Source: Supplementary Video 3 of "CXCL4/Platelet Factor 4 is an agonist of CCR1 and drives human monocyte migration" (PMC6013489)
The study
The authors test whether the platelet chemokine CXCL4 acts on human monocytic cells and through which receptor, using filter-chamber migration assays, receptor transfectants, inhibitors and live imaging.

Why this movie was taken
It belongs to a set filmed in the TAXIScan device, a horizontal microchannel 5 µm deep, with cells exposed to CCL2, CXCL4 or no stimulus. The supplement lists Video 3 as unstimulated THP-1 cells (a human monocytic line), but the title in the frames names CCL2, so this is taken as a CCL2 movie. Whether the cells are THP-1 or freshly isolated human monocytes is unsure. Cells are lined up at one end of a 260 µm terrace (in the first frame, cells lie along the upper edge) and 1 µM CCL2 is added at the other end. Transmitted light, no fluorescent marker, single panel, 37 °C. One image per minute for about 2 h; clock at bottom right, scale bar 100 µm.

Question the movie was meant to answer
How do the cells behave over 2 h when CCL2 is supplied from one end of the channel: do they move, in what direction, and with what shape?

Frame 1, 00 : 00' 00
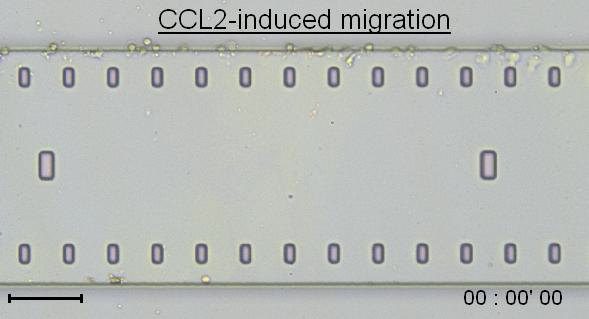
The cells here are human monocytic cells, most likely freshly isolated blood monocytes: rounded cells are about 10-12 µm across, clearly smaller than the roughly 17 µm cells in what appear to be this set's THP-1 films. They wait at the entrance to a 5 µm-deep gap that is shallower than a rounded monocyte, so any cell that enters must flatten and squeeze. Monocytes typically sense CCL2 through CCR2, a Gi-coupled receptor. In migrating leukocytes, stronger receptor signalling on one side favours PI3K and Rac activity and actin assembly there, while RhoA and myosin II contract the rear. The cell then crawls up the gradient, much as a monocyte does when it leaves blood for inflamed tissue. The experiment asks whether CCL2 supplied from the opposite end draws these cells across the terrace, and in what shape.

At time zero the population has not yet migrated. Most cells sit along the starting edge as small, rounded, refractile bodies, singly or in clumps, with no clear front or rear. A few toward one end already lie just inside the terrace, broader and paler, which fits flattening under the roof; loading flow could have pushed them in, so this is not evidence of chemotaxis. The middle of the terrace holds no obvious cells, giving a clean baseline. The few particles at the far edge are probably debris or stray cells. The gradient itself is invisible and is probably still forming.

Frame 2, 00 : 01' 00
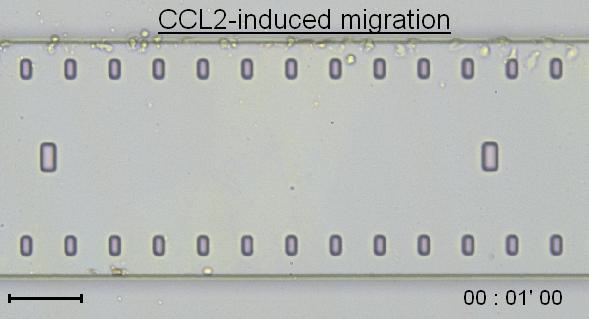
The first cells are slipping under the roof of the gap, but this is too early to call chemotaxis. The whole field shifted between frames, so I judge movement against the fixed pillars. Most cells still hug the starting edge, several now protruding slightly further inside. Near the middle of the row, a bright, rounded cell lies about 10 µm deeper than the irregular body seen there before, though it may be a new arrival. Two of the broad, pale cells at one end have advanced by several micrometres and look more elongated, while their neighbours have barely moved.

Such steps in one minute could be active squeezing, but residual flow from loading or adding chemokine could also push cells in. A protein of CCL2's size probably needs several minutes to diffuse 260 µm, so if it was added near time zero, these cells have met little of it. The central terrace remains empty of obvious cells; sustained advance would favour crawling over flow.

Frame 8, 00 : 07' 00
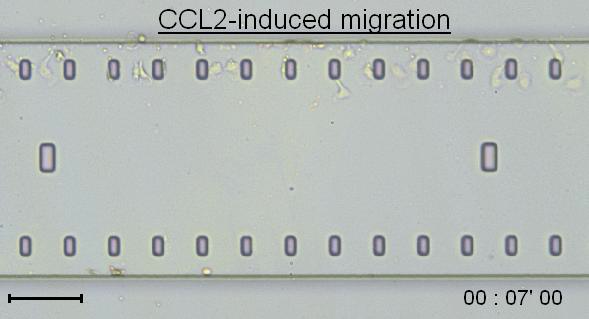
The monocytic cells are now crawling under the roof. Over six minutes many leave the starting edge, flatten, become paler and reach the first row of pillars. The bright, rounded cell near the middle first spreads against a pillar, then slides past it and elongates. It now has a broad fan at the front and a thin tail trailing back to the pillar, about 40 µm deeper than at 1 min. The fan is probably a lamellipodium of Rac-driven branched actin, while the tail suggests a rear still adhering before myosin pulls it free. A neighbouring pair advances about 30 µm, roughly 5 µm/min.

Such steady progress with polarisation and cell-to-cell differences makes loading flow, which I raised earlier, an unlikely main driver. The direction is toward the CCL2 side, and the chemokine has probably had time to reach these cells. Still, cells starting at one edge can enter only inward, so spontaneous crawling remains possible.

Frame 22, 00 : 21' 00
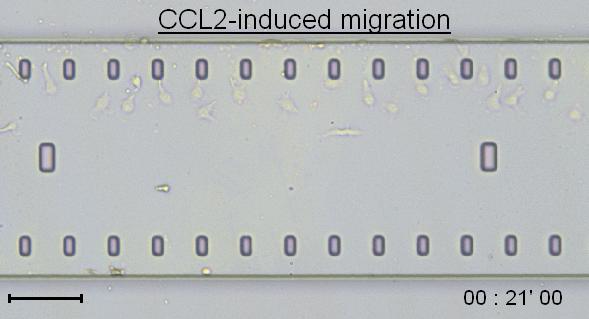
The monocytic cells have cleared the entrance pillars as a loose, one-cell-deep front, but most then slow. Two neighbours in the middle-left cover up to about 35 µm between 7 and 12 min. Over the next 9 min one gains roughly 20-25 µm and the other little, while both keep extending and withdrawing protrusions. Many cells are teardrop-shaped, body inward and tail toward the pillars, so rear detachment may limit speed. The leading cell supports this: from 8 to 14 min its front spreads but barely advances while its tail stays fixed to a pillar; the tail lets go by 15 min, and the cell then runs about 45 µm inward by 20 min, near 8 µm/min. CCL2 near 1 µM, far above CCR2's nanomolar affinity, could also saturate or internalise the receptor and blunt gradient sensing, although monocytes chasing a CCL2 source elsewhere internalised CCL2 with CCR2 yet stayed responsive (PMC3355119).

One small, refractile cell behaves differently. Between 12 and 19 min it crosses the mid-terrace at about 20 µm/min, first inward, then increasingly sideways. That compact, fast amoeboid style suggests a contaminating neutrophil or lymphocyte, which would favour a blood preparation, but this is a guess. The leading spread cell also lies stretched across the expected gradient at 21 min. Net movement remains inward, but these turns argue against tight steering, and dispersal from the edge remains possible.

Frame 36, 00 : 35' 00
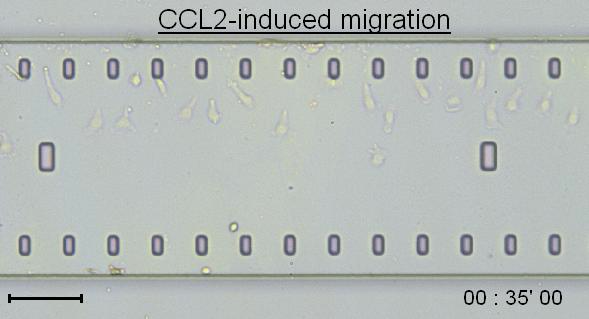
The monocytic cells now advance as slow, adherent crawlers at roughly 2 µm/min, down from about 5 early on. Several front cells gain about 25 µm in 14 min, while others barely move. Many are elongated along the expected gradient, with broad bodies inward and tails stretched toward the entrance pillars, as if rear release still limits them. The leading cell draws in its stretched ends between 23 and 26 min, becomes compact and creeps diagonally, about 30 µm inward and 45 µm sideways. Its repolarisation favours the CCL2 side but is loosely steered. Free of crowding, it is better evidence of bias than the cells near the edge, though still a single cell.

The fast, refractile cell travels diagonally at about 13 µm/min until 30 min, covering more ground sideways (about 90 µm) than inward (about 55 µm). It then halts just short of the far pillars: it still changes shape but shifts by less than 10 µm in the next five minutes. Receptor desensitisation near the source, or a shallower gradient, might explain this stall, but a random pause is equally possible.

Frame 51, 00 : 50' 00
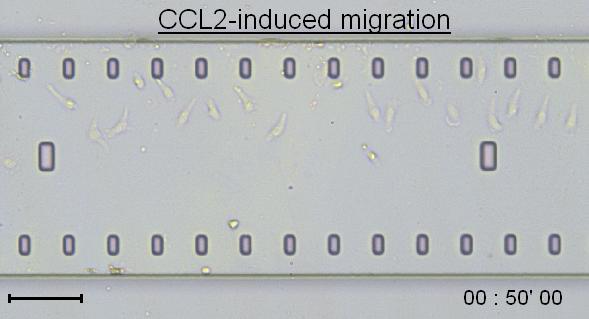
The monocytic population is close to stalling. The cells still extend and polarise, but most gain only 5-20 µm in 15 min, about 1 µm/min or less, against roughly 2 before. Most keep a broad body inward and a tail toward the entrance, so polarity outlasts progress, perhaps because adhesion holds the rear. A cell near one end shows that release is possible: its tail slides about 20-25 µm, while its body advances about 17 µm, mostly sideways. Another enters late, spreading beside a pillar near mid-row. A free particle between the cells meanwhile drifts about 50 µm inward, so slow fluid flow is probably present; the spread cells are not carried with it, as expected if they are firmly attached.

The leading cell creeps about 10 µm inward by 40 min, then shrinks back to about its starting depth. Between 48 and 50 min it becomes small and refractile, with a bright bead beside it. That could be strong contraction, tail fragmentation or early death. Its failure to progress weakens my earlier use of it as evidence of bias.

The fast cell stays near the far pillars, so a brief pause now looks unlikely. Receptor desensitisation, a gradient that decays or is disturbed by flow, or declining cell health could each explain the general slowing.

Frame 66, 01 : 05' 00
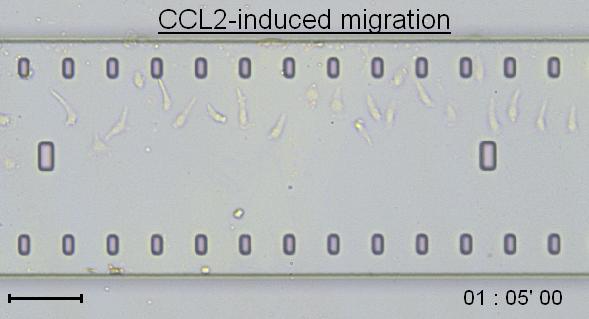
The front monocytic cells remain polarised but nearly stalled, while two of the cells deepest in the terrace reverse toward the entrance. The leading cell's compaction was not death: it re-spreads by 52 min, then moves about 30 µm back and 15 µm sideways. Its narrow tail now points toward the CCL2 side, so its front and rear have swapped, presumably by moving Rac-driven protrusion to the entrance side. The fast, refractile cell also drifts back about 15 µm, stretching and rounding on the way. The free particle ends this interval almost where it began, so net flow does not explain the leader's reversal. Two reversals suggest weak or lost steering where CCL2 should be highest, perhaps through receptor saturation or a flattened gradient.

Near mid-row, two late entrants spread and advance about 25-30 µm, roughly 2 µm/min, and another follows at the pillars. Most front cells gain 0-20 µm. Fresh entrants still moving argues against a uniform health decline and fits desensitisation with longer exposure, but also simple dispersal from a crowded edge.

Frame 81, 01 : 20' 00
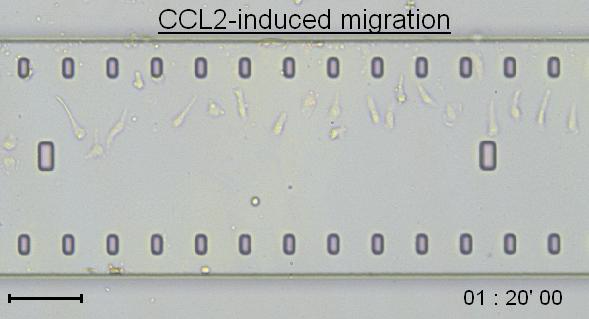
The monocytic population is holding its position, and the cells now move in conflicting directions, as expected if directional control is weak. Most front cells keep a broad inward body and a tail toward the entrance but barely advance. Three still progress about 20-35 µm: two at one end and the late entrant past mid-row, which streams a tail from the pillars, so motility is not lost. In contrast, a tailed cell near the entrance withdraws to its pillar after 70 min, and another shortens its front by over 10 µm late in the interval.

The former leading cell turns again: it forks, contracts and slides about 35 µm sideways with its tail trailing, so its reversal was not stable homing toward the entrance. Probably competing Rac-driven protrusions are taking over from one another. The refractile cell shifts sideways within three minutes, then rounds up and drifts about 15 µm entrance-ward. The free particle moves about 40 µm the same way, so this rounded cell may be loosely attached and partly carried by slow flow. A flattened gradient, desensitised CCR2 or undirected crawling would fit the mixture; unstimulated monocytes in a companion film also enter and wander at this stage, but far fewer of them.

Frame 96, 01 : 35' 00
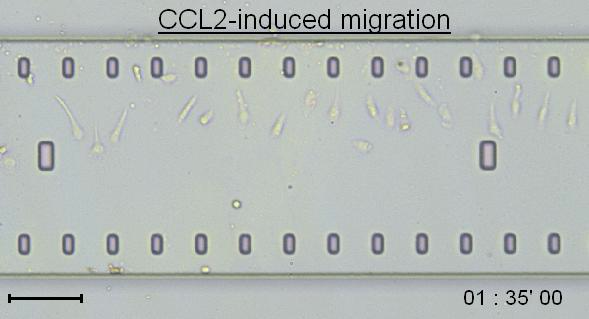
The older front stays polarised but gains almost no ground, while cells that entered later keep crawling inward. Most front cells still trail tails toward the entrance pillars and shift by only 0-15 µm, but the late entrant past mid-row advances about 35-40 µm, pulling its tail clear of the pillars. Near 88 min another cell appears at the starting edge, travels about 25 µm at roughly 4 µm/min, and flattens between the pillars. Arrivals thus start near the population's early speed, so slowing seems to depend on time since entry: desensitised CCR2 or strengthening adhesion could explain it, as could dispersal from the edge.

The isolated former leading cell alternates between spreading and compacting, rounding up by 90 min before re-spreading. It ends about 35 µm sideways and 15 µm inward, so protrusion and contraction persist with weak steering. The refractile cell moves about 30 µm sideways between 87 and 91 min while deforming, then rounds and stops, so it still propels itself at times even if flow carried it earlier.

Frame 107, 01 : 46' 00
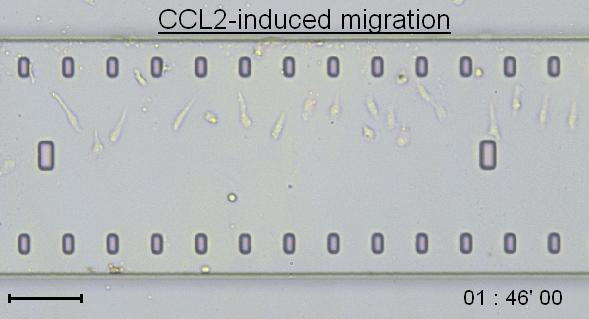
The monocytic front is essentially stationary, and the arrivals now falter too. Most front cells shift by under about 10 µm while keeping a broad inward body and a tail toward the entrance, so polarity persists, presumably through actomyosin, without producing much travel. One cell past mid-row creeps about 20 µm inward, while a neighbour draws back by several micrometres.

At the entrance, a rounded cell enters at about 2 µm/min, but two cells that were flat between the pillars lose their spread shape: one becomes small and refractile, and the other retracts toward its pillar. This weakens my suggestion that time since entry alone sets speed; poor attachment or declining health may also contribute.

The isolated cell stays mostly compact, rounding up and only partly re-spreading, and ends nearly 20 µm closer to the entrance, as if protrusion and contraction alternate without a stable front. The refractile cell deforms, steps about 13 µm entrance-ward between 97 and 99 min, then rounds and stops. Both move away from the CCL2 side, consistent with weak steering, though neither shows why.

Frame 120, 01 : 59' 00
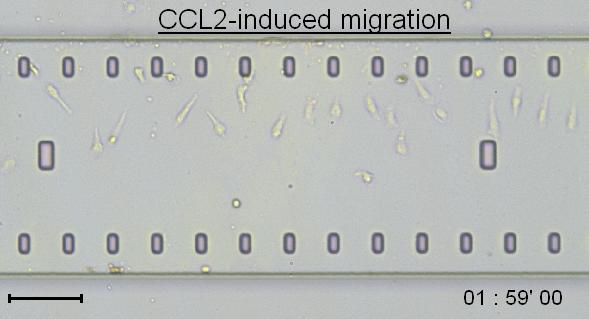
The monocytic population ends still motile but without a common advance. Past mid-row, the isolated former leading cell, now compact, travels about 60 µm inward at 4-5 µm/min, mostly rounded. It flattens near 117 min, then contracts again with a short tail. The free particle also drifts about 35 µm inward, so slow flow may help carry this loosely attached cell, although it outpaces the particle and keeps changing shape. Its run is therefore weak evidence for renewed chemotaxis.

Two front cells reverse. Near one end, a long cell shortens abruptly between 110 and 112 min and finishes with its body toward the entrance and its tail inward, suggesting myosin-driven retraction and swapped polarity. Near mid-row, another withdraws its front about 20 µm toward its pillar, starting before a new entrant reaches its tail. A rounded cell nearby re-spreads, tail toward the entrance, and the refractile cell steps about 10 µm, inward and sideways.

Most others barely move. The movie shows early inward crawling, polarisation and stalling. Unstimulated monocytes filmed the same way put only about five cells beyond the pillars in two hours, against about 20 here, so CCL2 probably drives the early entry.

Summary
Human monocytic cells typically sense CCL2 through CCR2. In migrating leukocytes, Rac-driven actin assembly extends the front while myosin II retracts the rear. At 0 min the cells sit mostly rounded along the starting edge. By 7 min many have squeezed under the roof, flattened and begun crawling inward at up to about 5 µm/min with a broad front and thin tail. By 21 min about 17 cells form a loose front beyond the entrance pillars. They then slow to roughly 2 µm/min by 35 min and 1 µm/min or less by 50 min; their mean depth past the pillars rises from about 40 to 50-55 µm by 35-50 min and hardly changes afterwards. Most keep a broad inward body and a tail toward the entrance until 119 min. Late entrants still advance, several cells reverse, and the early leader wanders back before travelling about 60 µm inward late on, perhaps helped by slow flow. The spread front largely halts before mid-terrace. Receptor desensitisation, a fading or flow-disturbed gradient, adhesion or declining health could each explain this.

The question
The cells move: between 0 and 21 min most go from the starting edge past the first pillars, toward the CCL2 side. They adopt an elongated shape, body inward and tail behind, clear at 50 and 95 min. Travel is short, and by 119 min most have barely progressed since 50 min, with two front cells reversing. This movie alone cannot separate guidance from dispersal, because cells starting at one edge can only enter inward and the gradient is invisible. The unstimulated monocyte film helps: no front forms beyond the pillars by 21 min, and only about five cells lie there at 119 min, so CCL2 probably drives the rapid entry. It is one field each, with fewer cells visible at the unstimulated edge. Turns and reversals deeper in argue against tight steering. The cells are most likely fresh monocytes, being smaller than the cells in the apparent THP-1 films of the set.

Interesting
1. The cells stay polarised for over an hour after net advance nearly stops (50 to 119 min). Adhesive rears may hold them back: the leader barely advanced while its tail was fixed to a pillar, then ran at about 8 µm/min once it let go at 14-15 min. ROCK inhibition lengthens monocyte tails with only a modest effect on speed (PMC4848558), so the cause is still a guess. Integrin blockade or a less adhesive coating should restore travel; imaging myosin and adhesions would test rear release.

2. Newcomers crawl at 2-4 µm/min while earlier arrivals stall. This could reflect CCR2 desensitisation at 1 µM, or dispersal from a crowded edge. Monocytes following CCL2 from a pipette stayed responsive and took up the chemokine (PMC3355119), so depletion of CCL2 is another possibility. Monocytes in the CXCL4 film enter more slowly but keep spreading deeper through the second hour, so the chamber itself need not stop them. I am moderately sure of the pattern, but some newcomers falter too. Lower doses, delayed loading, an internalisation-resistant CCR2 and a fluorescent tracer for the gradient would separate these.

3. Compact cells can outrun spread ones: a refractile cell reaches about 20 µm/min before 19 min, and the isolated cell covers 60 µm mostly rounded after 106 min. This may be a low-adhesion amoeboid mode, or the fast cell may be another leukocyte. A free particle drifts inward from 35 to 55 min, back from about 55 to 85 min and inward again after 106 min, at up to about 4 µm/min. Slow flow could therefore carry loosely attached cells and distort the gradient, but is far too slow for the early 20 µm/min run. Only two cells show this, so confidence is low. Tracer beads, CD14 staining, and varying adhesion or confinement would test it.

